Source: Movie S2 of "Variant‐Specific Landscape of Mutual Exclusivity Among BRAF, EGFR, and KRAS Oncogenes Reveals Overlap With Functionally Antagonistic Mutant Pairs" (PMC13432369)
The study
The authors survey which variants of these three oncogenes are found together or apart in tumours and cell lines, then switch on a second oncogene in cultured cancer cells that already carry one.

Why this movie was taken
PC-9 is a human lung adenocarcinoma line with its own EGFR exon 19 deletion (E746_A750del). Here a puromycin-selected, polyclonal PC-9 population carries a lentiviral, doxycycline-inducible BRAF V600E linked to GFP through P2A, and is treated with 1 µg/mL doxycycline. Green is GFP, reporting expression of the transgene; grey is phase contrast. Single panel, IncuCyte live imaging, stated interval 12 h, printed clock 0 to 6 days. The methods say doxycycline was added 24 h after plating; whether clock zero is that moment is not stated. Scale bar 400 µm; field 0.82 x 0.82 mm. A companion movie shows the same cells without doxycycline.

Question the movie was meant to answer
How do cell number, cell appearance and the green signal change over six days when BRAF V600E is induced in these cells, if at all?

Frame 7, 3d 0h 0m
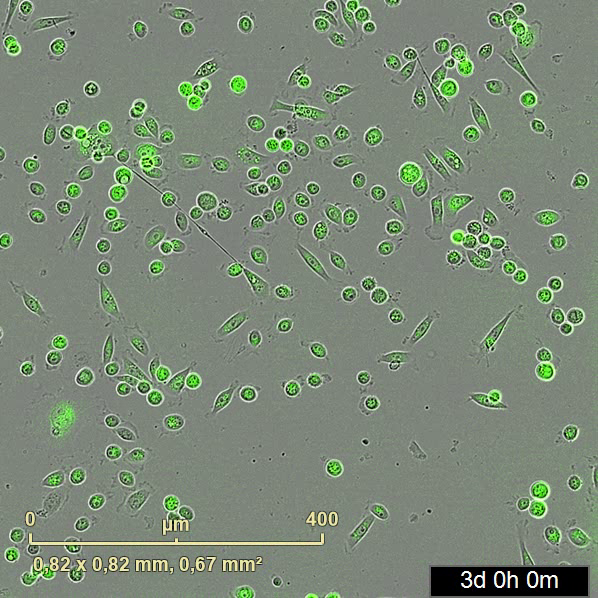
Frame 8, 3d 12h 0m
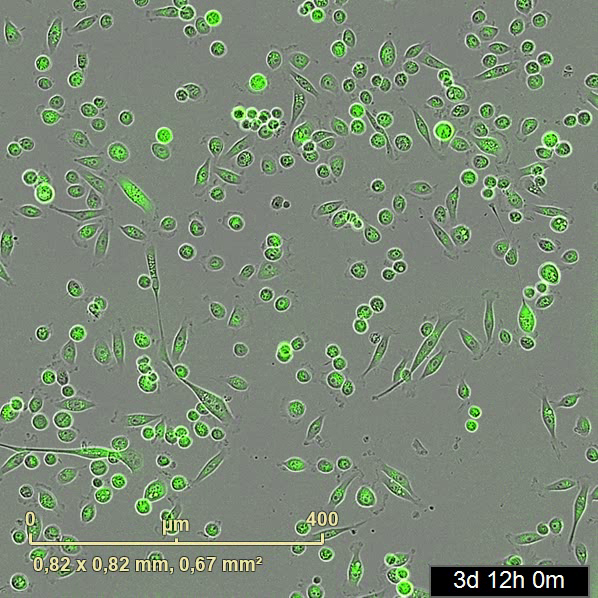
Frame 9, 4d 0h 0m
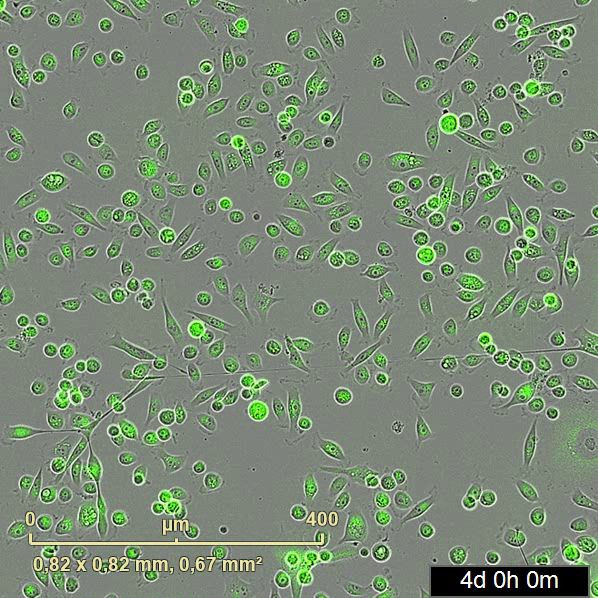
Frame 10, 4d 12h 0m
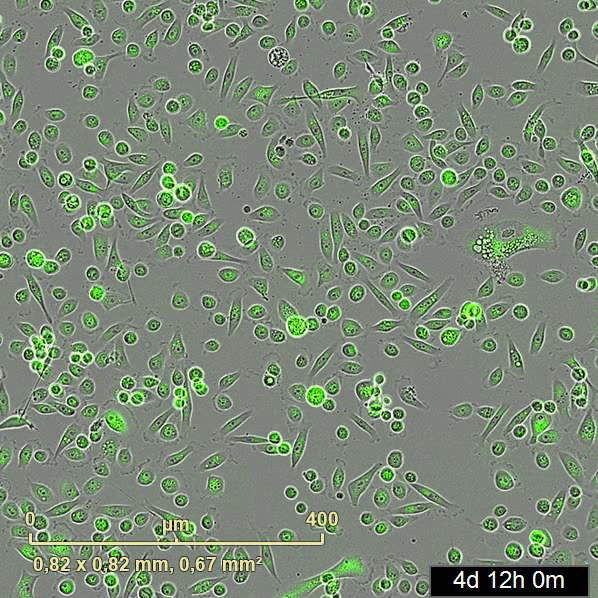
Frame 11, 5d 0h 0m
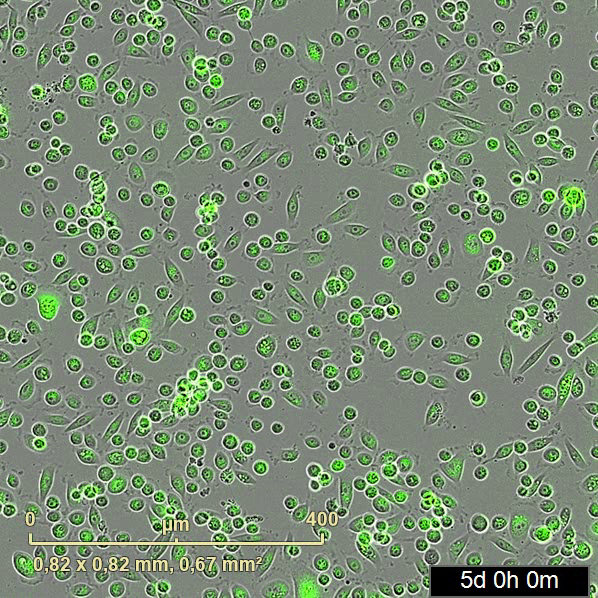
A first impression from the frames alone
The number of strong expressers stays at about 30 to 50 while the population grows roughly fourfold. Seen: strong expressers go from about 40 of 230 cells at 3 days to about 35 of 950 at 6 days, although they kept pace until 2.5 days, including apparent divisions. Inference: high BRAF V600E on top of mutant EGFR may be tolerated only below a signalling ceiling, so high expressers arrest, die or silence the transgene while low expressers fill the dish. Dimming through spreading or dilution by division would look the same. The hint of dose-dependent cost inside one well is useful because each well contains its own low-expressing comparison cells.

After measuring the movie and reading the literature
Flat bright-cell count depends on unreliable green scale
The number of very green cells looks flat while the culture grows fourfold, but the flatness depends on the brightness cut-off and on a green display that cannot be calibrated, so this one movie cannot show that cells with most BRAF V600E are being lost.

The needed tests cannot be run here: raw GFP at fixed scale, per-cell counts in GFP-only and wild-type BRAF wells, and lineages. What follows is one field of one movie.

The first reader saw strongly green cells stay at about 30 to 50 while PC-9 cells multiply. In displayed pixels this is roughly right. Cells rise from 240 to 998 between days 3 and 6, and those above a high cut-off go from 47 to 58, or 26 to 29 at a stricter one. At a moderate cut-off, GFP peaks double, 108 to 206. The ordinary cells dim as well: median green falls from 53 to 34.

The green scale is doubtful. A fixed background pattern, used as a ruler, weakens by 23% from day 3 to day 5, close to the 20% fall in median net green. Corrected for it, bright cells are 47 of 240, then 94 of 554 at day 5 and about 127 of 998 at day 6. A ruler made from the movie itself gives 253 of 998. But the ruler also sank by about a third in the uninduced control before recovering at day 3, so it may follow the medium rather than the display, and neither ruler can be read after day 5. It shows that the conclusion is fragile; it does not prove the cause.

Some measurements go the other way. Even with the first ruler the bright share is lower at 4.5 days (11.6%) and 6 days (12.7%) than at 3 days (19.6%), and at 5.5 days there are fewer bright cells than a simple dimming predicts, 53 against 85. At 6 days there are more than predicted, 58 against 21. Some real loss of strong expressers is therefore possible; arrest, death and silencing are all untested.

The 'kept pace, then stopped' claim compares different classes: before day 3 bright cells triple in one 12 h step, from 15 to 47, as nearly all cells turn green.

Controls in the paper do not single out V600E. Flow cytometry shows one broad peak like GFP-only, GFP-only stills look similarly even by day 4, by eye, and wild-type BRAF gives nearly the same GFP curve as V600E.

The paper reports the plateau and anticipates overgrowth by low or silenced expressers, without splitting cells by GFP. The nearest published result is ERK-mediated toxicity of induced KRAS in PC9; selection against high BRAF V600E was tested in colorectal cells.

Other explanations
1. Dose-dependent cost of high BRAF V600E (arrest, death, silencing): about 25% as a substantial contributor. For: points c-e above; known ERK ceiling in PC9. Against: tail share is back to 0.149 at 6 d, and 58 cells seen >80 against 21 [4-37] predicted from scaled day 3; GFP-only stills look similar by eye, to day 4 only; no rise in Annexin. Mechanism untested. 
2. Spreading and crowding: real at 6 d (spread median 27, round 45), but round cells alone also fall, 58 to 45. 
3. Dilution by division or changing induction between refreshes: not excluded; would dim all cells. 
4. Overlay clipping: displayed green is capped, so the top of the distribution is compressed; size unknown. 
5. Piled cells adding green at 6 d: small; S1 has 1 cell >80 then.

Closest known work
Nearest: PMC6298772 (opened, passages): inducible KRAS G12V in PC9, the same EGFR deletion; toxicity through ERK, rescued by trametinib; a lethal signalling threshold proposed. Differs: KRAS, bulk viability, no sorting by dose in one well. 
PMC6497655 (opened, passages): amplified BRAF V600E pushes ERK past an optimum; highest p-ERK cells are EdU-low and lose about 30-fold in co-culture; colorectal cells. 
PMC4478584 (opened, passages): KRAS plus EGFR mutants toxic in PC9, GFP control unaffected. 
PMC8992624 (opened, passages): review of the ERK 'sweet spot'. 
PMC6756020 (opened, passages): BRAF V600E plus NRAS Q61 suppress growth in melanoma. 
PMC13432369 (source, opened): plateau and silencing caveat. 
Left as new, if ever shown: only the in-well dose effect for BRAF V600E in EGFR-mutant cells.

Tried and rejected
Scaling the day-3 distribution by the median ratio gave opposite answers: more bright cells than predicted at 6 d (58 vs 21 [4-37]), fewer at 5.5 d (53 vs 85 [57-116]). Gain correction by background pattern: kept as a sensitivity test only, since the control drifts too. Confluence mask: saturates when dense and failed at frame 13. Round isolated cells: too few at 6 d (40). Tracking single cells: not attempted at 12 h spacing. GFP-only cells: compared by eye only.

